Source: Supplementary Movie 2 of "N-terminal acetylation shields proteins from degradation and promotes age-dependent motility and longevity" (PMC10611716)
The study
NatC is an enzyme complex that adds an acetyl group to the start of many proteins. The authors study what it does in human cells and in Drosophila melanogaster, where they made flies lacking Naa30A, the catalytic subunit of NatC, and examined adult males, including their reproduction.

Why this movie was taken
It is the control for an examination of testes and sperm. It shows sperm from control males (genotype y1/Y, with Naa30A intact); a companion movie shows sperm from Naa30A deletion males. Single greyscale panel with no colour marker; it looks like transmitted light with relief contrast (probably DIC), but the text available does not name the imaging method. How the sample was prepared and the age of the males are also not given there. 78 frames of 512 by 512 pixels; no clock is printed and the frame interval is not known. Scale bar 20 µm.

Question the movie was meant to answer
What do sperm from control males look like, and what, if any, movement do they show over the recording?

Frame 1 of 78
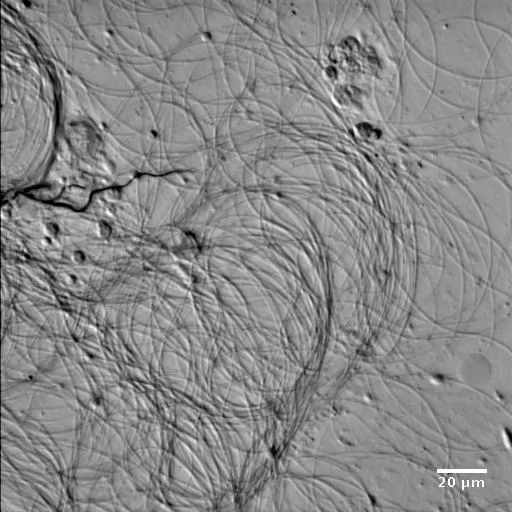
These are sperm from a control *Drosophila* male with Naa30A, and so NatC's catalytic subunit, intact. From other work, each *D. melanogaster* sperm is about 1.8 mm long and nearly all flagellum: a dynein-driven axoneme runs beside mitochondrial derivatives behind a needle-like head about 10 µm long. Spermatids elongate together in cysts of 64, are separated into individual cells, coil at the testis base and pass to the seminal vesicle. Sliding between axonemal doublets then bends the tail in travelling waves. The movie sets the normal baseline for shape and beating, against which sperm lacking Naa30A can be judged.

Here the sperm have produced very long, thin tails of fairly even width, many of them lying free as single filaments, so elongation and probably individualization have succeeded. The field spans only about 200 µm, so a full-length sperm would cross it several times; tails sweep through as smooth arcs and loops, and many run side by side in curved bundles, as expected of sperm spilled from a packed store. The tightly curved mass at one edge may be sperm still held in tissue, the dark branching thread is possibly a trachea, and the rounded clusters are probably other cells or debris. Heads cannot be told from tails. Curvature alone does not show beating, so motility remains untested until later frames.

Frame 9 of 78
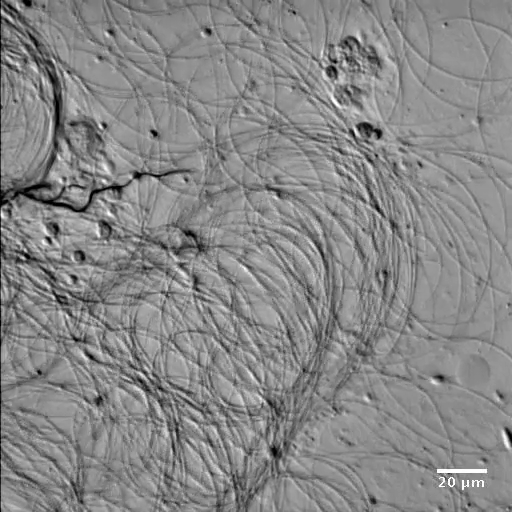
The control sperm are motile: their tails shift and re-bend from frame to frame while the presumed trachea, the cell clusters and nearly all the rounded bodies stay in place, which argues against stage drift or bulk flow. Movement is strongest in the crowded bundles. The compact arc bounding the central swirl loosens into separate, spread tails, rounded loops form within the swirl, and a strand below it draws together and then splays again. Along the swirl's lower border and in the mass beneath it, most curves also advance the same way, away from the tissue mass and toward the convergence knots, by about 0.2 µm per frame. Single tails outside the outer bundle and toward the large cell cluster shift by a micrometre or two, whereas those beyond the lower knot hold nearly the same arcs and may be quiescent or stuck to the glass.

Dynein-driven bending probably powers this, with neighbouring tails pushing and dragging one another, so some displacement will be passive. The shared advance could be bends travelling along the tails, tails gliding lengthwise around their curves, or elastic uncoiling after release; the gather-and-splay fits beating better. With no known frame interval, beat frequency and wave speed cannot be read.

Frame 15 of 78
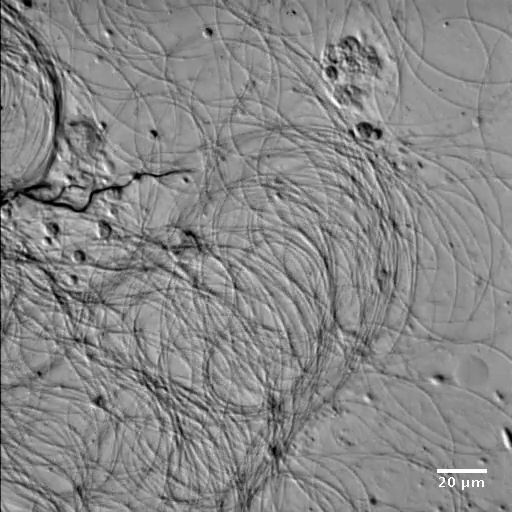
The control sperm keep bending, and the activity is sustained: tails in the crowded swirl rearrange progressively across the interval while the cell clusters and presumed trachea hold still. A small hooked fold inside the swirl fades by about frame 13, while the neighbouring loop persists and becomes a clearer oval. The compact arc along the swirl's inner margin separates into more widely spaced tails, and the tails in the lower neighbouring mass change from steep strands to broader curves.

The knots where many tails converge below the swirl barely move, yet curves along the lower border and in the mass beneath keep advancing toward them at about 0.2 µm per frame. The flagella therefore seem to re-bend between points of entanglement or adhesion: dynein sliding probably keeps generating bends, which move through the tangle although its anchor points do not. An advance that does not slow makes simple elastic recoil less likely, though passive dragging by neighbours remains. Just outside the outer bundle, a free tail flattens its arc by about a micrometre on an otherwise empty background, so movement is not confined to crowded tails. Those beyond the lower knot stay nearly still.

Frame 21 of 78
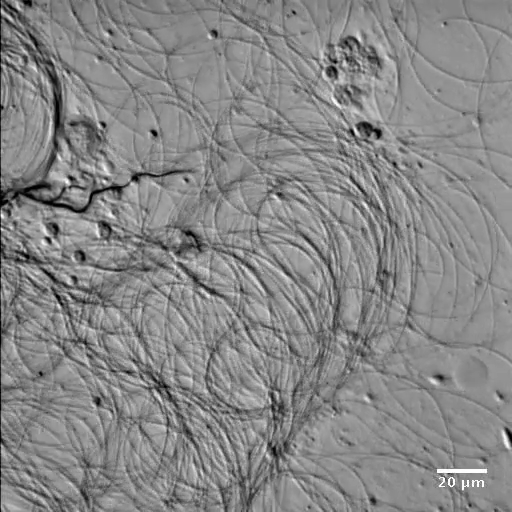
The control sperm keep beating, and neighbouring tails now sort into shared curves. Beside the rounded cell at the swirl's inner edge, loosely crossing tails draw together stepwise into a short, compact strand, most distinct at the end. Meanwhile the persistent oval loop rounds out as its upper arc becomes clearer, and tails higher in the swirl spread into a broader open curve. Bundling and spreading thus occur at once within the same tangle, which a single relaxation or bulk flow would not readily produce.

Dynein-driven bends probably press neighbouring tails together in some places and pull them apart in others; contact and fluid drag could then align such long filaments without any signalling between cells. The convergence knots below the swirl still hold their positions while curves along the border continue to advance toward them, supporting bending between restraints. The free tail just outside the outer bundle reverses, bowing outward by about 2.5 µm while small bodies near it stay put. Such a reversal with no neighbour touching the moving stretch is hard to explain by recoil and points to active bending, although its ends run into the bundle and could be tugged there.

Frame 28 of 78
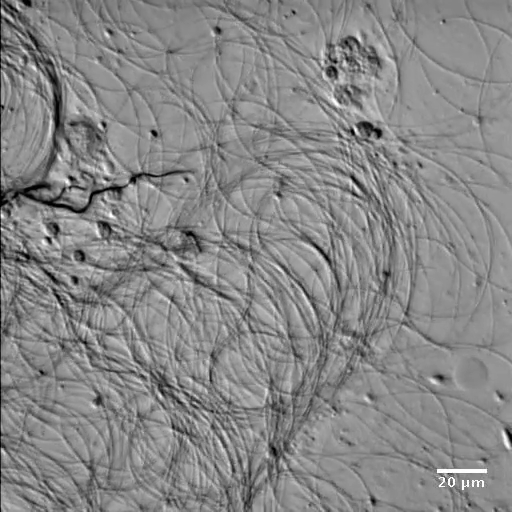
The control sperm keep beating, and the bundles formed by their tails prove temporary. The compact strand beside the rounded cell lengthens away from it and becomes less dense, while tails higher in the swirl gather into a new dark arc. The persistent oval loop loses definition along its lower-left side but keeps its upper arc, probably because individual tails within it are bending or sliding away from its edge.

The upper convergence knot beneath the swirl becomes more diffuse, whereas the lower one stays compact: the upper may be a looser crossing that beating can spread, the lower a firmer entanglement or adhesion. A change of focus could contribute to the fading, but not easily to the altered curves. Sparser tails above the swirl also take up new crossings and arcs, and the free tail outside the outer bundle bows out by roughly another 5 µm until it meets its neighbour. Movement thus extends well beyond the densest tangle, though passive pulling remains possible. Only the tails beyond the lower knot clearly stay still.

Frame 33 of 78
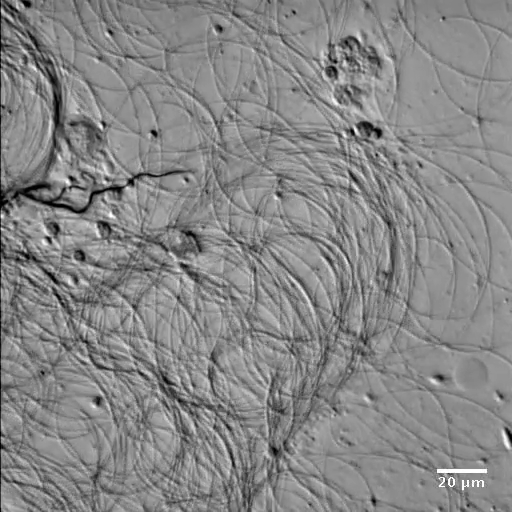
The control sperm keep beating, and this round of bending dismantles the oval loop, the longest-lasting shape in the swirl. Its upper arc fades stepwise until only part of the side nearest the rounded cell remains, while a wavy strand running crosswise just above it becomes sharper. The loop was therefore probably several overlapping tails briefly sharing a curve, not one stably coiled sperm. The compact strand beside the rounded cell also frays into separate tails at its far end, and the arc higher in the swirl bows outward.

Tails also gather anew: they radiate from a crossing near the top of the inner swirl, and others draw into a steep strand just above the lower knot. That knot still holds, consistent with a firm tether against which dynein-driven bends redirect the free lengths, though neighbours could be pulling them. Along the lower border, curves keep advancing toward the knots at about 0.3 µm per frame, so the shapes dissolve while the movement that carries them goes on. Sparse tails above the swirl form broader, rounder arcs, so rearrangement continues there too.

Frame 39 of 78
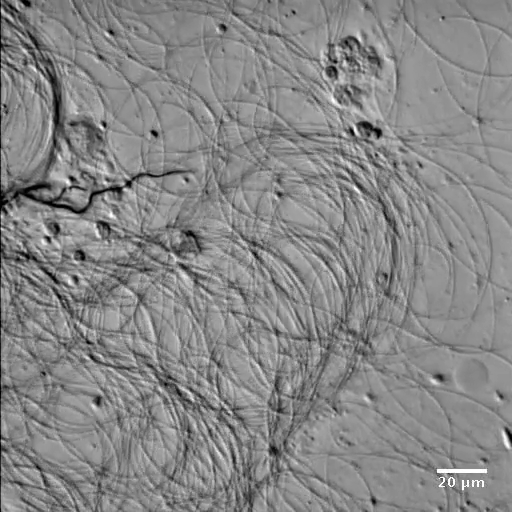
The control sperm keep beating, and their tails exchange one shared curve for another. The crossing near the top of the inner swirl loses its radiating look: a short, steep strand hanging from it lasts through most of the interval and then disperses, while tails at the crossing close into a dense oblique streak. Below it, the bold inner arc separates into several roughly parallel tails. The last side of the former oval loop also fades, as expected if it was only a transient overlap.

Farther out, tails align into a longer, continuous arc, so the outer bundle rearranges too. A small ring beside it becomes clearer, either a cell uncovered by shifting tails or a tight loop of tail. The lower knot still holds, so dynein-driven bends are probably redistributing slack between tethers, with neighbours dragged along. Curves along the lower border still advance toward the knots, at about the same rate as in the first frames. Elastic unwinding should slow as it is spent, so this steadiness favours motor-driven bending midway through the recording.

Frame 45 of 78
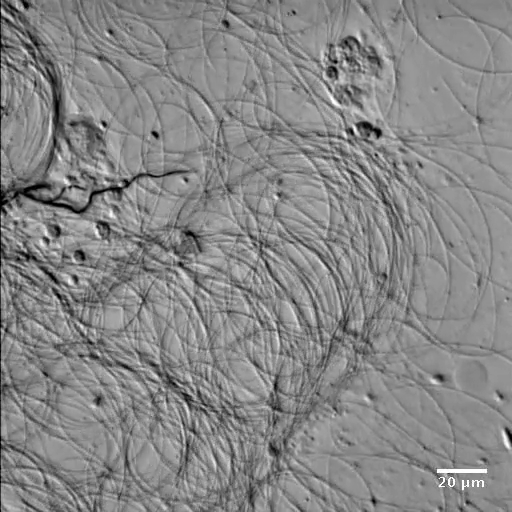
The control sperm keep beating, and some of their tails now return to an earlier arrangement. The crossing near the top of the inner swirl, which had closed into an oblique streak, opens early into radiating tails again and stays open, so it is probably a lasting contact or entanglement around which flagella re-bend, rather than a chance overlap. Between it and the upper knot, the inner tails bow into broader, separate arcs. The upper knot sharpens again, so its earlier blurring was not a permanent release.

Meanwhile the long outer arc progressively splits into separate tails, another shared curve that did not last, and a rounded arc becomes clearer above the crossing. Gathering at some sites while neighbours spread fits dynein-driven bending, with passive dragging, better than gradual elastic unwinding. The lower knot holds its place but looks less compact; a small focus change could contribute. The swirl's outline stays put, yet curves along its lower border still move through it toward the knots. A long free arc past the large cell cluster also shifts by a micrometre or two, whereas tails beyond the lower knot barely change.

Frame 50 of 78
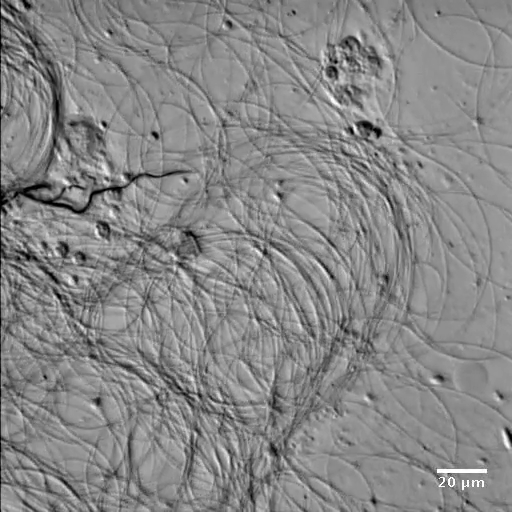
The control sperm keep beating, and the outer bundle gathers again: tails that had separated draw into a long, dark arc, clearest near the end, which then bows slightly outward and begins to loosen. Inside it, tails passing over the rounded cell line up into a broad arch descending toward the foot of the outer bundle. The strand along the swirl's lower border tightens and then frays at its outer end, while tails in the mass below draw into two steep, separate strands. Repeated gathering and release fits ongoing dynein-driven bending, with passive dragging of neighbours, better than one-way uncoiling.

One small rounded body near the presumed trachea, still until now, shifts about 7 µm within some five frames toward a neighbour that stays put, and a smaller body beside it moves about 2 µm. Beating tails probably push them; stirred fluid is less likely, because nearby bodies, the trachea and the large cell cluster do not move. The lower knot holds, while curves along the lower border continue toward the knots.

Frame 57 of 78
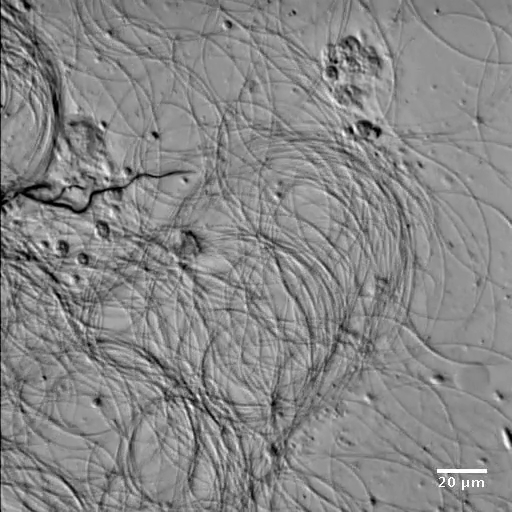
The control sperm keep beating, and their tails now gather most along the swirl's lower border. The strand there, nearly straight at first, spreads into several tails that arch up into the swirl at its outer part, while the part farther in draws into a dense, twisted-looking cord. Just below, the two steep strands become the sides of a rounded loop as tails bend across between them early on, and the loop then persists. A second curved edge sharpens gradually inside the swirl above the cord. Opposed changes so close together fit dynein-driven bends pushing slack into curves between contact points, with neighbours dragged along.

The broad arch over the rounded cell disperses, opening a clearer gap beside that cell, and the remaining tails run from the upper crossing toward the foot of the outer bundle. The crossing and knots hold, supporting lasting restraint there. Sparse tails above the swirl now sweep sideways by about 3 to 6 µm in seven frames past small bodies that stay put, so loosely packed sperm move too. Tails in the tightly curved mass at the edge also shift their lines, so these crowded sperm are probably motile as well.

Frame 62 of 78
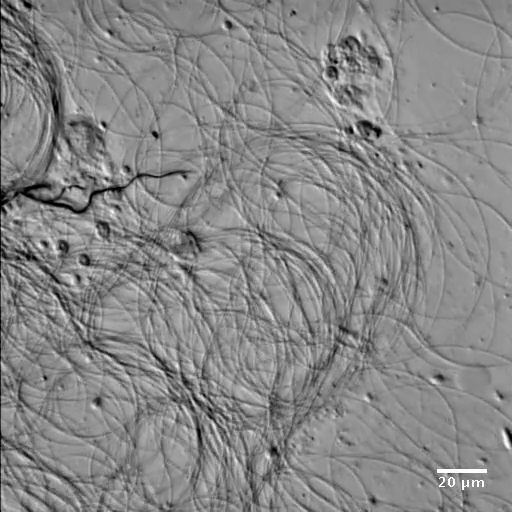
The control sperm keep beating, and along the swirl's lower border their tails now pull in what they had spread. The arched tails there first fan apart, then flatten toward the cord, which thickens and takes on closely spaced ripples a few micrometres apart. These could be short dynein-driven bends carried by neighbouring tails roughly in step, though overlapping or twisted tails could look similar.

The loop below opens as its outer side disperses and its inner side stays bold, and the curved edge above the cord fades; both were therefore probably temporary alignments of several tails. Higher in the swirl, tails bend across a formerly clear oval space, while those descending from the upper crossing gather into a rounder, denser arc. The upper knot grows diffuse again but the lower one holds, supporting a looser contact above and a firmer tether below. Curves along the lower border advance toward the knots faster than in the previous interval, at roughly 0.4 µm per frame, and sparse tails above the swirl keep sweeping sideways. Beating this late shows no sign of running down there.

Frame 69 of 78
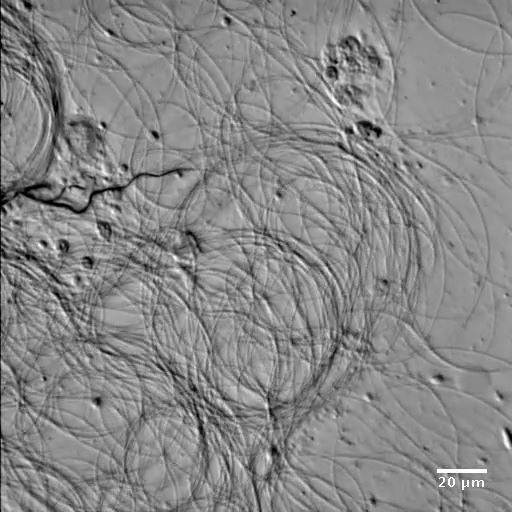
The control sperm keep beating, and the cord they had packed along the swirl's lower border now loosens. The part of it nearer the tissue mass opens into finer, spread tails, and the closely spaced ripples become less distinct by the end. The ripples were therefore temporary, consistent with bends briefly aligned between neighbouring tails, though crossing tails could still explain them.

As the cord spreads, tails converge more sharply on the upper knot, which becomes a compact point with strands radiating from it. It has now blurred and sharpened repeatedly without leaving its place, so it is probably a lasting contact whose tails change tension or focal height, rather than a loose crossing. The lower knot also holds. Between these restraints, tails round into two neighbouring ovals inside the swirl, and the loop below regains a fuller outline. Dynein-driven bending, with passive dragging, probably keeps shifting slack between contacts, and curves along the lower border still move toward the knots near the end of the recording.

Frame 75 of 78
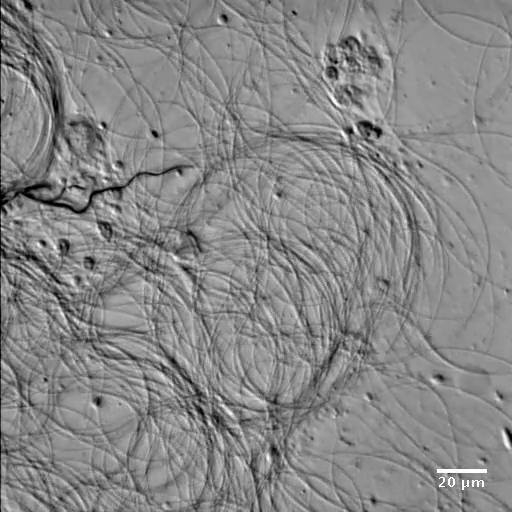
The control sperm keep beating to nearly the end of the recording, and the cord along the swirl's lower border packs together again. Its tails draw into a thick, dark oblique strand, so the loosening seen before was one phase of repeated gathering and release, not lasting relaxation. Just below, the rounded loop loses its outline partway through as steep, crossing tails fill it, supporting the view that it was a temporary alignment.

Higher up, the bold inner arc splits into several roughly parallel tails, while the outer bundle tightens into a long, continuous curve. The upper knot softens after its sharp convergence but keeps its place, and the lower knot holds even as the strand beneath it splays. Dynein-driven bending, with neighbours passively dragged, is probably still shifting slack between these restraints. Curves along the lower border go on advancing toward the knots, so the movement of control sperm is sustained and keeps its direction there. Whether whole sperm travel with these curves cannot be told, because no point on a single tail can be followed through the tangle; progressive swimming is not tested.

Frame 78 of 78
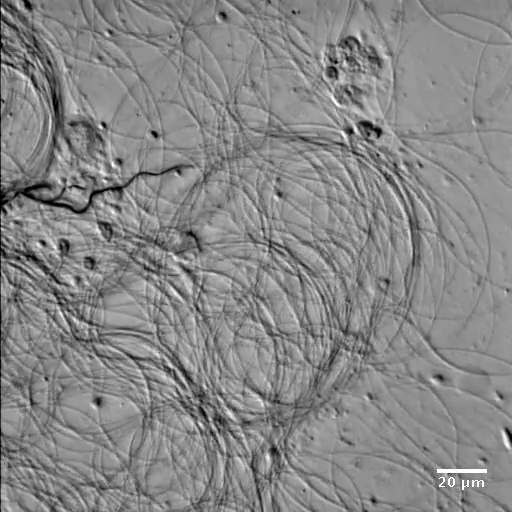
The control sperm are still beating in the last frame, with no sign of the swirl's activity running down, although the mass below it changes more slowly than at the start. Inside the swirl, tails running from beside the rounded cell line up through the upper crossing into one broad arch that descends to the dark junction at the foot of the outer bundle, growing clearer step by step. Beneath it, tails gather into a short, kinked oblique streak, while the oval below first clears and is then crossed by other tails. The cord along the lower border loosens again at its upper end as the outer bundle stays tightly drawn. The crossing and both knots keep their places, so dynein-driven bends, with passive dragging, probably still pass slack between them.

Control sperm thus show long, thin tails and sustained bending, in sparse tails above the swirl as well as in crowded bundles; along the lower border their curves have moved steadily toward the knots, some 20 µm in all. Tails beyond the lower knot stay nearly still. This movie gives a baseline for motility, but cannot show what loss of Naa30A does, nor whether these sperm can fertilize.

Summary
These are control *Drosophila* sperm, known from other work to be almost entirely flagellum, about 1.8 mm long (PMC6388916). Dynein sliding along the axoneme probably bends the tails, while crowding and tethering shape those bends and drag neighbours passively.

In frame 1 the tails lie in curved bundles. By frame 21 the compact inner arc has loosened and tails gather beside the rounded cell. An oval loop, clear at frame 21, is gone by about frame 39, so it was probably a passing overlap. The outer bundle splits by frame 45, regathers by 50 and is tightly drawn at 78. The lower-border cord packs at 62, loosens by 69, repacks by 75 and loosens at its upper end by 78. Beneath these changes, curves along the lower border advance one way, toward the knots, in every interval, at about 0.2 to 0.4 µm per frame and some 20 µm in all. The lower knot holds throughout, whereas the upper one blurs and sharpens. The presumed trachea's base and the large cell cluster stay put, arguing against stage drift. With no frame interval, these are frame numbers, not durations.

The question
Partly answered. Control sperm have long, thin, fairly even tails, single or bundled (frame 1). They move throughout: tails in crowded regions re-bend, gather and separate repeatedly, as frames 21, 45, 62 and 78 show. The swirl shows no decline, though the mass below it changes more slowly late on. Sparse tails move too: several above the swirl sweep 12 to 18 µm between frames 1 and 78, mostly after frame 50, and a free tail beside the outer bundle draws in by frame 15 and bows out again by 28. Only tails beyond the lower knot stay nearly still. Active beating is the best reading: the free tail reverses, the one-way advance does not die away as recoil should, and most small bodies stay put while tails pass. Whether the advancing curves are travelling waves or gliding tails is unresolved. Heads, whole-cell length, beat frequency and progressive swimming cannot be judged. In other work, sperm from seminal vesicles beat more slowly than sperm recovered from mated females (PMC3098850), so this may be a resting baseline. In the companion movie, tails lacking Naa30A also visibly re-bend, so their movement is not abolished; without frame intervals, rates cannot be compared.

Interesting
First, the lower knot stays put while tails around it rearrange (frames 1 to 78). It could be an entanglement or adhesion to glass or tissue. I am confident it persists, but not why. Non-stick coverslips, focal stacks and labelled heads and tails would help.

Second, neighbouring tails share curves, most clearly in the cord at frames 62 and 75, and along the lower border these curves advance in one direction. Contact and fluid drag might align their beating. I am fairly sure of the alignment and direction, unsure of any synchrony. Fast imaging of sparsely labelled tails at different densities, with some sperm immobilized, could separate coordination from dragging.

Third, a few small rounded bodies move: one among the sparse tails shifts about 10 µm between frames 1 and 78, and another below the trachea moves about 7 µm between frames 45 and 50. Most others stay within about 1 µm, even one in the lower mass with tails passing it, so tail contact is likelier than stirred fluid. The movement is clear, its cause uncertain. Tracer beads with motile and dynein-inhibited sperm would test this.

